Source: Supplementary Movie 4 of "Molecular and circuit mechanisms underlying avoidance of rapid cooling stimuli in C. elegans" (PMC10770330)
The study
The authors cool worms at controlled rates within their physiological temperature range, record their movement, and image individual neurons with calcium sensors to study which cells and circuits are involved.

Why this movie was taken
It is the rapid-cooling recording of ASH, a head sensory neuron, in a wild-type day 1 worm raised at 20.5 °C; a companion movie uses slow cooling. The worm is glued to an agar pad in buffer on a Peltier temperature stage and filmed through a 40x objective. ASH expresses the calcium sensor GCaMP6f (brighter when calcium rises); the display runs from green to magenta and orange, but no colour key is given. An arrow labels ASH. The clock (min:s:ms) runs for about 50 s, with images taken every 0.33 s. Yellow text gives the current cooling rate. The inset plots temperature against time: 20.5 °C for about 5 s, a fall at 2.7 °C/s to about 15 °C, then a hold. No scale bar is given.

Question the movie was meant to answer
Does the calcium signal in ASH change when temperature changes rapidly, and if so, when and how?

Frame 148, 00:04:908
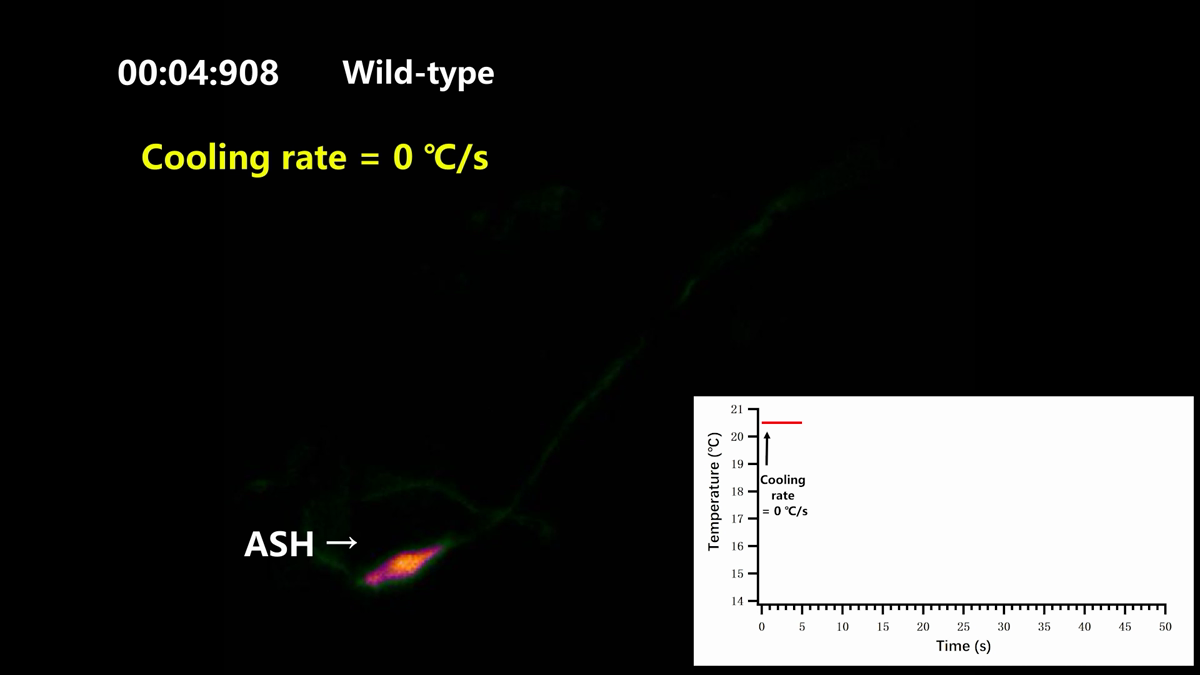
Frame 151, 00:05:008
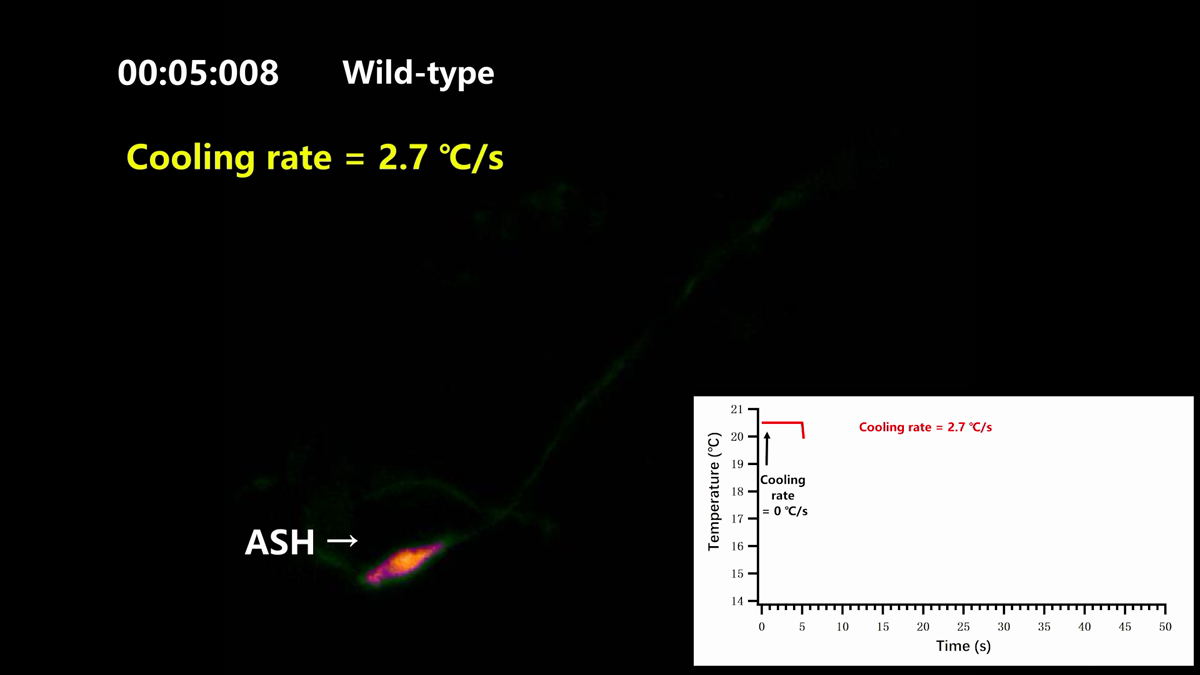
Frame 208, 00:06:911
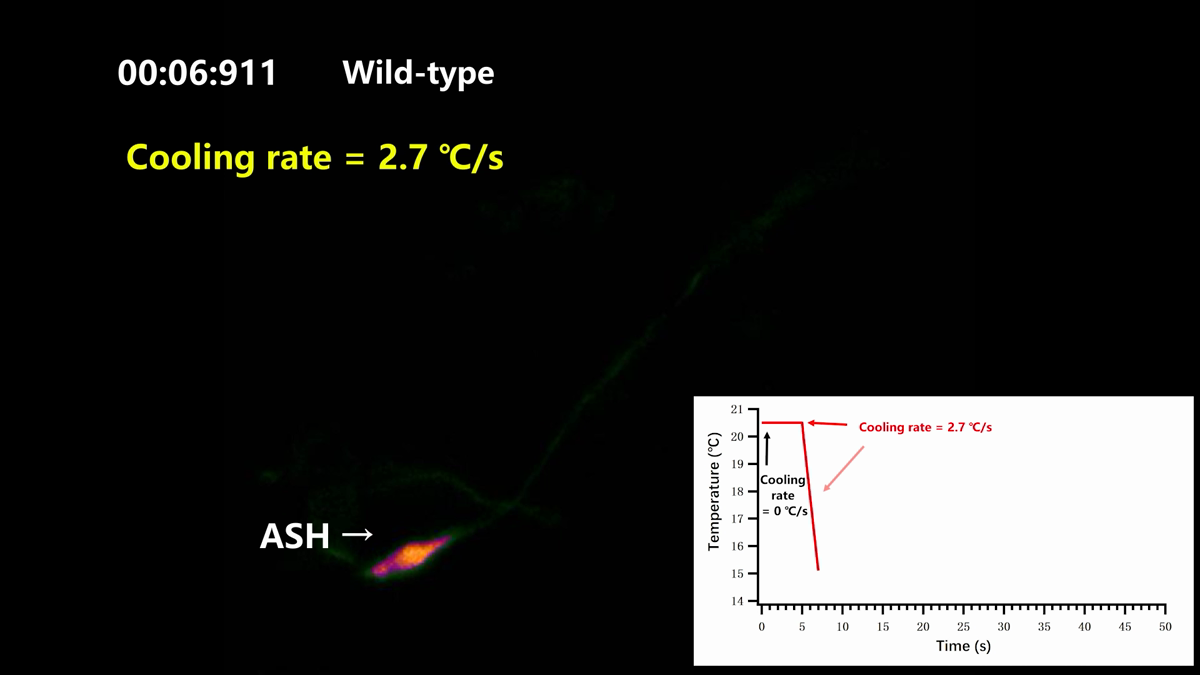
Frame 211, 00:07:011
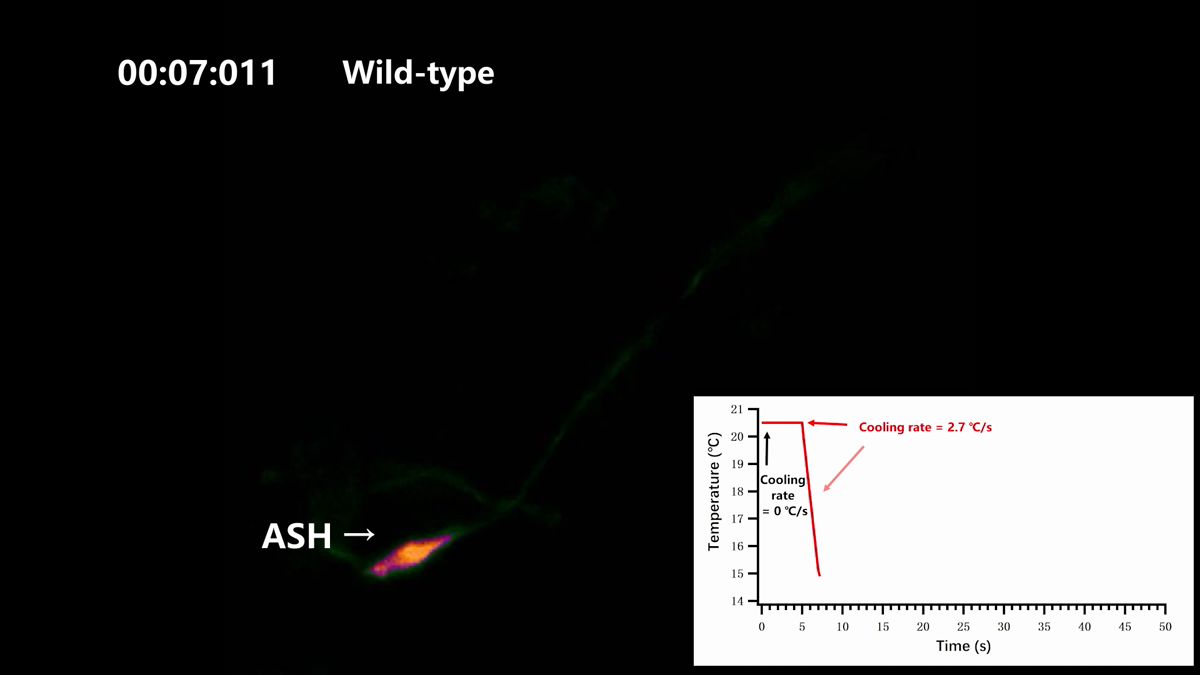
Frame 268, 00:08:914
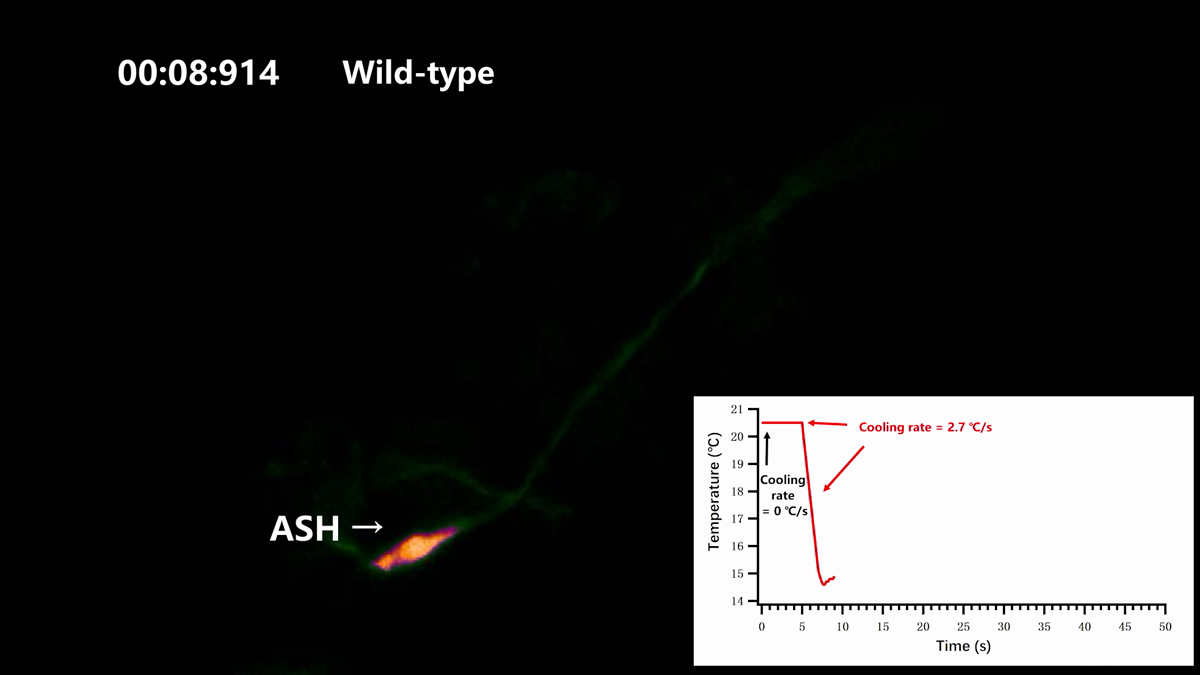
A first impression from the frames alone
ASH calcium stays flat through almost the whole steep fall and turns upward only as the ramp ends. Seen: across about six images between 5.0 and 6.9 s the cell body shows no clear rise. The first step up comes at about 7.0 s, at roughly 15 °C, and the signal then climbs in every image. A cell reporting instantaneous cooling rate would be expected to rise during the ramp. Inference: the delay could mean an accumulated drop or threshold near 15 °C, slow signalling inside ASH, input from other neurons, tissue lag behind the stage, or a response to cooling slowing down (an off-response). The background does not explain the delay.

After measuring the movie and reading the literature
Cold-sensing nerve cell brightens two seconds late
In this one recording a worm's ASH nerve cell starts to brighten about two seconds after the displayed cooling begins; the paper's average plots favour a lag of roughly fixed length over a cell that detects the end of cooling, but the cause is untested.

ASH is a head pain-sensing neuron that the authors show is needed for worms to back away from fast cooling. The first reader noticed that its calcium signal shows no clear rise while temperature is plotted as falling, and turns upward as the fall ends. The cause could not be tested: there is no synchronised thermometer record and no second rapid-cooling ASH movie.

What is seen, in 1 of 1 such movies: the cell body stays within about 2 % of baseline for six images at 5.0-6.7 s, is 5 % up at 7.0 s and about 20 % up at 10 s. Drift is smooth and the soma is not saturated. Against a perfectly flat ramp, the brightest pixels sit slightly above the falling baseline trend, and hinge fits turn at 6.4-6.55 s, just before the ramp ends. AIZ and RIA, in other worms, also rise only after about 7 s (2 of 2), though these worms move at about that time. Slow-cooling ASH shows no comparable transient.

What it means is narrowed by the paper's figures, read by eye. An end-of-cooling response should come later in longer ramps. At 1.4 °C/s the mean ASH trace rises at about 8.9 s, before its ramp ends at about 10.4 s. Four of five mean traces share an onset near 8.6-9 s. The fifth, the short ramp to 17 °C, begins at about 7.6-8 s, as an end-of-cooling response predicts. The authors also describe 1.4 °C/s transients at about 5-8 s, earlier than I read. A 15 °C threshold is excluded by responses to 25.5-20 and 20.5-17 °C. Relay from other neurons is unlikely: four of four transmission mutants keep the response, while a cilia mutant largely loses it.

A lag of roughly fixed length is the best fit, at about 60 %. Its size is uncertain: 2 s in the movie, nearly 3 s in Supplementary Fig. 1k and 4 s in Fig. 1o, although the last two both plot 20 worms. Methods describe a probe near the nose, yet a referee was told that plotted values are set values. Cell-body movement starts near 7 s in two of four calcium movies, but not in Movie 4, so it is only a hint of late cooling.

The delay is already plotted in the paper (Figs 1-3, Supplementary Fig. 1) and was raised by a referee. Fig. 4 and most supplementary figures were not opened. What is left is a latency reading and an inconsistency in plotted lag. Interest is low.

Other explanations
1. Off-response to cooling slowing or ending (about 13 %). For: Movie 4 timing, AIZ and RIA timing, and the earlier onset for the 17 °C ramp. Against: the 1.4 °C/s mean rises mid-ramp, and slow ramps give almost nothing at their end; hinge fits in Movie 4 fall before ramp end.
2. Fixed accumulated drop (about 6 %). Against: at the shared onset the plotted drop is about 5.5 °C at 2.7 °C/s but about 3.5 °C at 1.4 °C/s, and the slow ramp to 15 °C gives little.
3. Absolute threshold near 15 °C (about 2 %). Against: 25.5-20 and 20.5-17 °C also evoke responses.
4. Input from other neurons (about 3 %). Against: by eye onset is unchanged in 4 of 4 mutants (unc-13, unc-31, unc-7, unc-9), peaks not significantly different although unc-7 and unc-9 means look smaller; osm-6 is strongly reduced and restored in part in ASH.
5. Display, focus or drift artefact in Movie 4 (about 3 %). Against: no jump, two soma measures agree, delay also in the 20-worm plots.
6. Undetermined combination (about 13 %).
Slow signalling inside ASH is one part of the favoured fixed lag and cannot be separated from clock or thermal lag here.

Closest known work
PMC10770330 (source, opened) is nearest: same neuron and stimulus, the delay is plotted for 20 worms, and a referee raised the same question. What is left as new is only a reading of latency across its plots and the 2 to 4 s inconsistency in plotted lag.
PMC8099987 (passages opened): OLL neurons give rapid calcium transients when buffer cools from 27 to 10 °C; different neuron and larger drop; no cold latency in the passages read.
PMC6062085 (opened by word search only, no match): ASH calcium model, no comparison obtained.
PMC5142811 and PMC3703451 (not opened): leads only. Searches in checks showed no other ASH cooling study.

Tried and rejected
Saturation: none in Movie 4 over 4-12 s; AIZ and RIA somata approach display white, so their sizes are not used and their onsets are less secure. A focus or drift jump: none in Movie 4; but AIZ, RIA and slow ASH move at 7.0-7.7 s, so movement may affect those traces, and AIZ lies 3-5 SD below trend just before it rises. Display update delay: 0.33 s, too short. A shared movement onset as proof of late cooling: clear in 2 of 4 movies and absent in Movie 4, so demoted to a hint. Fogging in Movie 2: the brightness jump at about 4.6 s coincides with an added text label, so it is not used. Background flatness: at the display floor, uninformative.

